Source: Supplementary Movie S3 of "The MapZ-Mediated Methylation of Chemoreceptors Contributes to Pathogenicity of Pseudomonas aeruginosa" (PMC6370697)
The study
The authors study how MapZ, which binds the second messenger c-di-GMP, and the methyltransferase CheR1, which methylates chemoreceptors, relate to chemotaxis and infection.

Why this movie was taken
A scratch-wound assay with a strain lacking cheR1 and carrying a plasmid (ΔcheR1/p); companion movies show PAO1 and a MapZ-overexpressing strain. A confluent layer of human lung-derived A549 cells was scratched with a tip or needle, releasing cell contents. Single panel: phase contrast (grey) with fluorescence overlaid. Bacteria were stained with Vybrant DyeCycle Green (green); propidium iodide marks damaged cells (probably the yellow-orange signal). 20x objective; scale bar probably 10 µm, as in the related figure. 91 frames; the printed clock runs 00:00 to 30:03, probably min:s (about 20 s per frame), although the methods state every 30 s for 15 min.

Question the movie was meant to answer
How are the bacteria distributed around the wounded A549 cells, and does this change over time?

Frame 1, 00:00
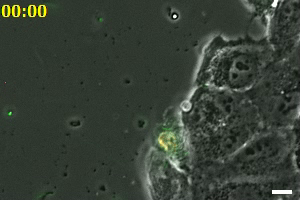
The scratch has left a margin of A549 lung epithelial cells beside bare substrate, with one badly injured cell at the edge. Propidium iodide, normally excluded by an intact plasma membrane, has entered this cell and marks its compact nucleus, while neighbours with clear nuclei and nucleoli remain unmarked. The rounded vesicle on the margin nearby is probably a membrane bleb. The injured cell is presumably leaking amino acids and other small metabolites, making a local source of attractant.

*P. aeruginosa* swims with a polar flagellum and senses such gradients through chemoreceptors that control the kinase CheA and, through CheY, flagellar reversals. CheR1 methylates the receptors to reset their sensitivity, giving the cell a short memory for comparing concentrations as it swims; c-di-GMP-bound MapZ inhibits CheR1. If this is the Δ*cheR1* strain, as the file match suggests, the bacteria should adapt poorly, and the test is whether they still gather at the wound.

At the start, only a few DyeCycle-stained bacteria are distinguishable in the gap, including one compact cell far from the margin; faint streaks may be swimmers blurred during exposure. DyeCycle signal surrounds the injured nucleus, but it could be early-arriving bacteria or dye bound to the dead cell's own nucleic acids, so this frame alone cannot establish attraction.

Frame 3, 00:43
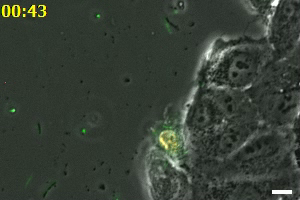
The margin cell has probably pulled in its bleb: the rounded protrusion shrinks by 00:23, and at 00:43 only a tiny remnant sits in a smoother edge. In other cells, a bleb retracts when actin and myosin rebuild a contractile cortex beneath the detached membrane. Here that would fit a stressed but living cell, which still excludes propidium iodide; a vesicle breaking off and drifting away could look similar, but the remnant left in place favours retraction. In the injured neighbour propidium iodide is still entering: its nucleus is already brighter than at 00:00, as more dye crosses the leaky membrane and binds DNA.

Bacteria are moving through the gap, with different rods appearing from moment to moment. One near the top shows a dark rod beside a displaced DyeCycle streak, probably because it swam between the two exposures. Two compact bacteria far from the margin only wobble around their original positions, as cells held to the substrate by one pole might. The DyeCycle signal around the injured cell has not clearly grown, so traffic is evident but net attraction is not.

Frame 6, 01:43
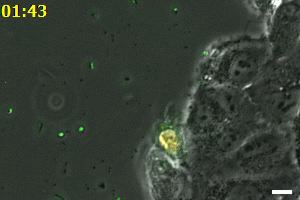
Swimming bacteria are settling, but on bare substrate as readily as at the wound. By 01:03 a DyeCycle-stained bacterium has stopped beside one already held far from the margin, and by 01:23 another has settled higher in the gap; both are still there at 01:43. One more has reached the intact cell at the upper corner of the margin by 01:03 and stays at its edge. In other work, *P. aeruginosa* first holds to surfaces by a pole or flagellum, often reversibly, which would fit their wobbling. DyeCycle signal around the injured cell shows no clear increase, so these captures could reflect chance encounters with surfaces and do not show attraction.

That upper corner cell, which lies above the one that blebbed, is relaxing and probably spreading: its bright phase rim fades and its pointed corner rounds outward, as expected if the edge thins. Actin-driven protrusion into the free space is a likely cause. It still excludes propidium iodide, while the injured cell's nucleus goes on brightening as the dye keeps entering.

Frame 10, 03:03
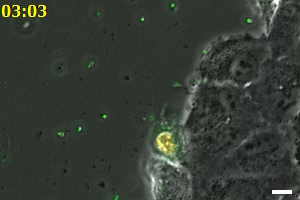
Bacteria keep switching between swimming and holding the surface, and still show no preference for the wound. High in the gap, a DyeCycle-stained bacterium has held one spot since 00:00; another lands beside it by 02:22, and a third settles next to the epithelium at the top of the gap. Meanwhile, a bacterium held far from the margin since 00:00 fades by 02:43 and is gone from its place at 03:03, which supports reversible attachment. The long-held pair still pivots in place. Near the injured cell, single swimmers pass, and a dark rod lies across its nuclear edge only at 02:43. Such visits show that bacteria reach the wound, but DyeCycle signal there does not clearly build up.

The epithelial cell below the injured one reshapes, most clearly between 02:43 and 03:03: its upper edge draws back, while from 02:22 to 03:03 the propidium iodide-stained nucleus shifts by about 2 µm toward the gap. Actomyosin contraction in that neighbour, tugging on the dead cell, is a likely cause, though loss of a substrate attachment could release both. Neighbours still exclude propidium iodide.

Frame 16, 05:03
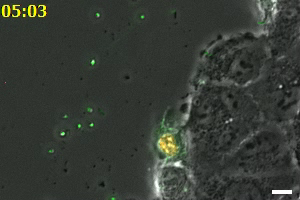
Bacteria are collecting more readily on open substrate than at the wound. Far from the margin, the three held at 03:03 are joined by another by 03:43 and more from 04:23, giving a loose group of at least six by 05:03. Bacteria already held may slow or trap later swimmers, but chance landings could also explain it. Attachment remains reversible: the bacterium beside the upper epithelial cells leaves its place after 04:03.

At the injured cell, a thin strand projecting into the gap gains lasting DyeCycle signal from 03:43. Bacteria may have stuck to this probable retraction fibre, though dye binding to leaked nucleic acid would look similar; it is the first hint of a local gain, not proof of attraction.

The epithelial cell below keeps rounding, pulling in its gap-side edge mainly by 04:03, as contraction or loss of adhesion would produce. Above the injured cell, the margin cell develops a phase-dark bulge from 04:03 that enlarges, probably a new bleb or protrusion. Both cells still exclude propidium iodide.

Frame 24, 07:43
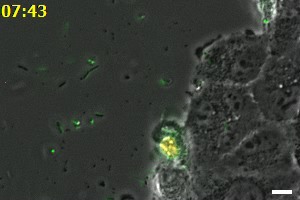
The injured cell's remains are now swelling. A phase-dark lobe appears beside its propidium iodide-stained nucleus by about 06:23, and by 07:43 it arches over the nucleus. With the membrane already leaky, water entry lifting membrane off the cell body is a likely cause. Short rod-like DyeCycle signals shift around the nucleus, especially from 06:42. Some are probably bacteria exploring the remains, but stained cell debris cannot be excluded. The strand meanwhile loses its DyeCycle signal, so the earlier hint of lasting local gain there weakens.

On open substrate, bacteria still come and go: the group stops growing, while a long rod, bent at its middle like an unseparated pair, settles in the upper gap by 06:23 and stays. The bacterium held high in the gap since 00:00 leaves after 07:03. Others hold nearer the epithelium, one in the gap from about 06:03 and some briefly beside the rounded cell from 06:23, too few to show attraction.

The margin cell's dark bulge is gone by 07:23, favouring a reversible bleb in a living cell, while a second one enlarges at the corner of the upper cell. Both cells still exclude propidium iodide.

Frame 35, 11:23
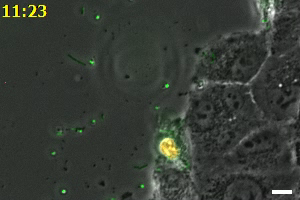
The injured cell's swelling reverses, so the earlier lobe was transient. It splits into two by 09:03; the part beside the nucleus is gone by 10:03 and the upper part is almost gone by 11:23, while a faint outline remains. Membrane lobes probably ruptured or leaked until their contents optically matched the medium, though flattening is possible. Propidium iodide keeps accumulating in the nucleus. One rod-like DyeCycle signal keeps its place above the nucleus from 09:23, perhaps a lodged bacterium or a stained fold. The upper cell's dark bulge shrinks by about 10:23, so it too behaves as a reversible bleb.

Some bacteria on open substrate hold on for many minutes: one has kept its place in the upper gap since 01:23 and one in the group since 03:43. The long rod swivels against the first of these, touching it at its end or side, so it may be held by contact with that cell as well as by its own pole. Another near the margin pivots, then looks compact at 11:23, as if upright. Newer captures occur high in the gap from 08:23, at the spot vacated earlier, beside the rounded cell from 09:03 and low in the gap by 10:43. A bacterium just beyond the remains appears only at 11:23, so preference for the wound is still unproven.

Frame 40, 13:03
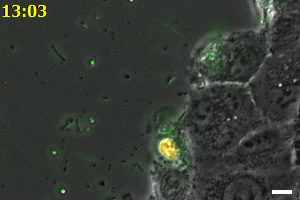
A DyeCycle-stained body probably shed by the scratch has settled onto the monolayer. Far out of focus at 11:23, it drifts through the gap, sharpens by 12:43 and overlies the upper epithelial cell at 13:03. Its granular texture suggests a detached cell or cell fragment, perhaps carrying bacteria. The sudden DyeCycle gain there is therefore delivery of material, not evidence of chemotaxis, and no propidium iodide signal shows that the underlying cell has lost membrane integrity.

Bacteria now reach the substrate beside the wound in a small burst: two rods lie just outside the rounded neighbour at 11:43, about four at 12:43 and two or three at 13:03. They shift or swap places between frames, so this is heavier traffic rather than a stable cluster. A rod also lies along the border between the remains and the margin cell from about 12:03, while the bacterium just beyond the remains has left. The remains lift a faint lobe again, clearest at 13:03. The rounded neighbour is flattening, its bright phase rim much reduced since 04:03.

The long rod slides free of the bacterium it was touching by 11:43, bends at its middle again and is nearly 10 µm farther from the wound by 13:03. Pilus-driven crawling or a released contact would explain this; the other bacterium stays put.

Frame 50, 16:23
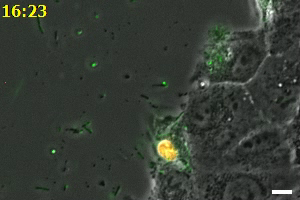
The delivered body has now come apart or spread over the upper epithelial cell. It rocks as a compact mass until 14:43, then by 15:03 has extended past the cell's free edge and stays there, resolving into small DyeCycle-stained grains. A shed fragment losing its membrane and slumping would do this, though rolling into focus may contribute; some grains could be carried bacteria. The underlying cell still excludes propidium iodide, with its nucleus intact.

The injured cell's remains begin to swell again: the faint lobe keeps its outline, while a small phase-dark pocket opens beneath it from about 15:03 and enlarges by 16:23, as fluid lifting the membrane would do. Two dark rods lie across the lobe at 15:43 and have turned by 16:02, as bacteria crossing the remains would. Just outside the injured cell, the burst of rods has thinned, but one DyeCycle-stained rod moves a few micrometres closer and then holds its place from about 15:03, a single capture rather than accumulation. Nuclear propidium iodide is now over three times its starting level, still confined to this cell.

The long rod creeps steadily about 17 µm farther from the wound, roughly 5 µm per minute, while attached neighbours stay put, which favours type IV pilus-driven crawling, although slow drift remains possible. In the open-substrate group, compact bacteria lie flat as rods by 15:23, and the margin bacterium still pivots.

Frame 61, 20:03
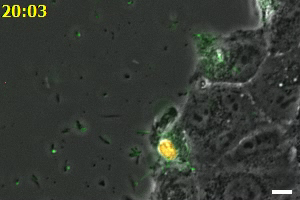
Bacteria are now gathering beside the wound. The single rod held just outside the injured cell since about 15:03 acts as the seed: a filament roughly 15 µm long hooks onto it at 17:03 and stays in contact until 17:43, a second rod lies against it by 18:02, others join by 18:43, and a splayed knot of several rods persists at 20:03. This is the first lasting local gain there, while the open-substrate group thins. Division could not build it so fast, so it reflects capture of arriving cells. Leaked attractants may have biased their approach, but sticky debris or mutual adhesion could also hold them, so chemotaxis remains unproven.

The filament, probably an unseparated chain, lies free in the gap by 18:02, and one like it reaches the open-substrate group by 19:23. Its intermediate positions suggest the same cell or chain travelling away, so contact with the wound need not last.

The remains' third swelling grows, its dark lobe lengthening along the margin cell and about doubling in area by 20:03, consistent with continued membrane lifting. The delivered material shifts a few micrometres toward the gap with the upper cell's free edge, probably carried by spreading. That cell's nucleus and nucleoli stay visible, and it still excludes propidium iodide.

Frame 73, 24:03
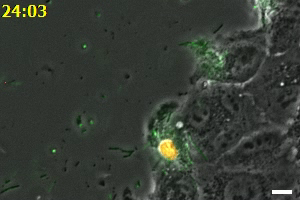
Bacteria are now occupying the injured cell's remains as well as the substrate beside them. DyeCycle-stained rods line the border with the margin cell from about 22:03, more signal collects along the gap-side edge of the remains, and by 24:03 a long filament reaches from that border across the intact neighbour. Leaked attractants may have biased their arrival, but trapping in folded membrane is equally plausible, and some streaks could be stained folds.

The nearby knot opens from 21:23 into looser rods, then a branched chain about 14 µm long pointing away from the wound. Crawling or pushing within an adherent cluster could do this. Rods also project from the delivered material, supporting bacterial colonisation of it, while others persist on open substrate and long rods settle low in the gap, far from the wound, from 23:23. Surface capture is therefore still not confined to the injury.

The remains' third swelling keeps enlarging rather than collapsing, and a phase-bright body, probably a vesicle, rounds up at its border with the margin cell by 24:03. Nuclear propidium iodide has levelled off since about 16:00, as if the DNA is near saturation, though the display is close to its limit. All neighbours still exclude the dye.

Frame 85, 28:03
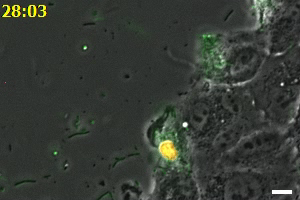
The injured cell's remains are collapsing again, so the third swelling lasted longer but was also reversible. The lobe keeps its rounded outline until about 26:02, then draws in to a narrow tip by 27:23, leaving a dark pocket on the gap side. Renewed rupture or leakage of the lifted membrane is likely. The phase-bright vesicle is fully compact by 24:43 and persists.

A rod within the lobe's outline shifts toward the tip by 26:42, and several rods point outward there at 27:23 and 28:03. They are probably bacteria moving through or over the folds, although folding membrane could carry them. Signal along the margin-cell border falls, and its long filament is gone by 28:03, so occupation is dynamic.

The knot tightens into a small loop from 24:43, then reopens into a chain by 28:03, showing loose adhesion. The larger gain is now far from the wound: low in the gap, several long rods and chains settle and pivot from 24:23, roughly doubling the attached area there, and a filament about 10 µm long joins the open-substrate group by 27:23. Along the bottom of the margin a phase-dark lobe, probably a bleb or protrusion of another epithelial cell, pushes into the gap. It shows no propidium iodide, which still marks only the original nucleus.

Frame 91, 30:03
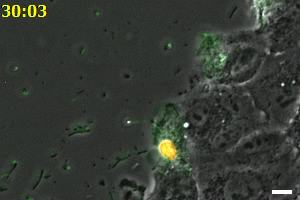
The injured cell's remains are rearranging again: the dark gap-side pocket loses its phase contrast, and by 30:03 a rounded, granular mass replaces the pocket and narrow tip. Folded membrane probably opened and spread over the pocket as contents and water redistributed. A thin DyeCycle streak crosses the pocket at 28:43, then more diffuse signal spreads there; bacteria may contribute, but redistributed stained debris explains the smooth gain better. A second, smaller phase-bright vesicle appears beside the remains by 29:03. The dark lobe at the bottom of the margin extends until it meets the neighbouring epithelial edge, still without propidium iodide.

Bacteria keep colonising both sites. The chain beside the wound persists, but rods on open substrate also bundle against the long-held filament, and more settle nearby. Another filament shifts several micrometres and swings nearly a quarter turn, as crawling or pivoting would do.

Overall, this movie shows a late gain of attached bacteria beside the wound, ending about twice as dense as on the rest of the substrate. That gain is essentially one knot, and bacteria also build up far away, so weak chemotaxis, chance capture and mutual adhesion all remain plausible. Propidium iodide still marks only the original nucleus.

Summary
Scratching leaves one A549 cell at the wound margin with a leaky membrane, a presumed source of attractants. Propidium iodide marks its nucleus from 00:00, rises more than threefold by about 16:00, then levels off near the display limit. No other cell visibly takes it up by 30:03, although neighbours bleb, contract and spread; the neighbour below rounds until about 04:00–05:00, then flattens. The dead cell's remains swell and collapse repeatedly, with lobes near 07:43 and 13:03 and a long third swelling from about 15:03 to 26:42, probably as water enters and lifted membrane ruptures.

Bacteria swim through the gap and attach for anything from seconds to many minutes; some spots on open substrate stay occupied for more than 15 minutes. By 05:03 a loose group holds there, and one long rod travels about 17 µm between 13:03 and 16:23, possibly by pilus-driven crawling. Rods visit the substrate beside the wound in a burst near 12:43; one holds there from about 15:03, and a knot grows on it from 18:02. Rods appear along the remains by 22:03–24:03, while long rods and chains settle low in the gap, far from the wound, from about 23:23. DyeCycle-stained material that lands on the upper cell around 13:03 adds signal there without showing chemotaxis.

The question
The movie answers this partly: the distribution does change, but late. Until about 11:00 almost no bacteria stay on substrate within 30 µm of the injured nucleus, while a group sits 30–60 µm away. After 18:00 that near zone fills, the group roughly halves, and the far substrate also gains; at the end the near zone is about twice as densely occupied as the rest. This is essentially one knot, so weak attraction, chance capture, mutual adhesion and sticky debris all remain possible, and DyeCycle signal over the remains cannot be counted as bacteria. In other work with airway cells, wild-type PAO1 swarmed to scratch wounds within a minute, peaked at 2–5 minutes and needed the chemotaxis genes (PMC4816407); no such surge appears here, although the delay between scratching and 00:00 is unknown. The PAO1 companion movie shows bacteria on the propidium iodide-positive cells from the first minutes to the end. The supplement lists this movie as Δ*cheR1*, and *cheR1* mutants elsewhere swim but turn less and respond poorly to gradients (PMC3062574). Poor early gathering therefore fits impaired adaptation, but one field per strain, with different wounds and staining, cannot prove it.

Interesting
1. Long rods or chains become common on the surface: those over about 9 µm rise from almost none before 07:00 to about two per frame after 26:42. They could be unseparated daughters, true filaments or cells aligned by contact; one bends sharply at its middle, as an unseparated pair would. I am confident of the trend but not the cause. Membrane and DNA staining would reveal septa; a *pilA* mutant would test whether pili drive their movement.

2. The dead cell's remains swell and collapse repeatedly, with the dark pocket giving way to a granular mass by 30:03. Repeated lifting and rupture might release attractant in pulses. The shape changes are clear; pulsed release is a guess. A membrane dye, a cytosolic tracer and altered osmolarity would test it, with a bacteria-free control.

3. Many late bacteria are conspicuous dark rods with weak DyeCycle signal, whereas early ones often look like bright points. The brightest DyeCycle spots lose about half their intensity after 19:00, but those in the PAO1 companion do not. Lying flat explains some of this; bleaching, dye efflux or dilution by growth could add to it. Constitutive GFP, efflux mutants and reduced illumination would separate these causes and show whether dye-based counts miss bacteria.

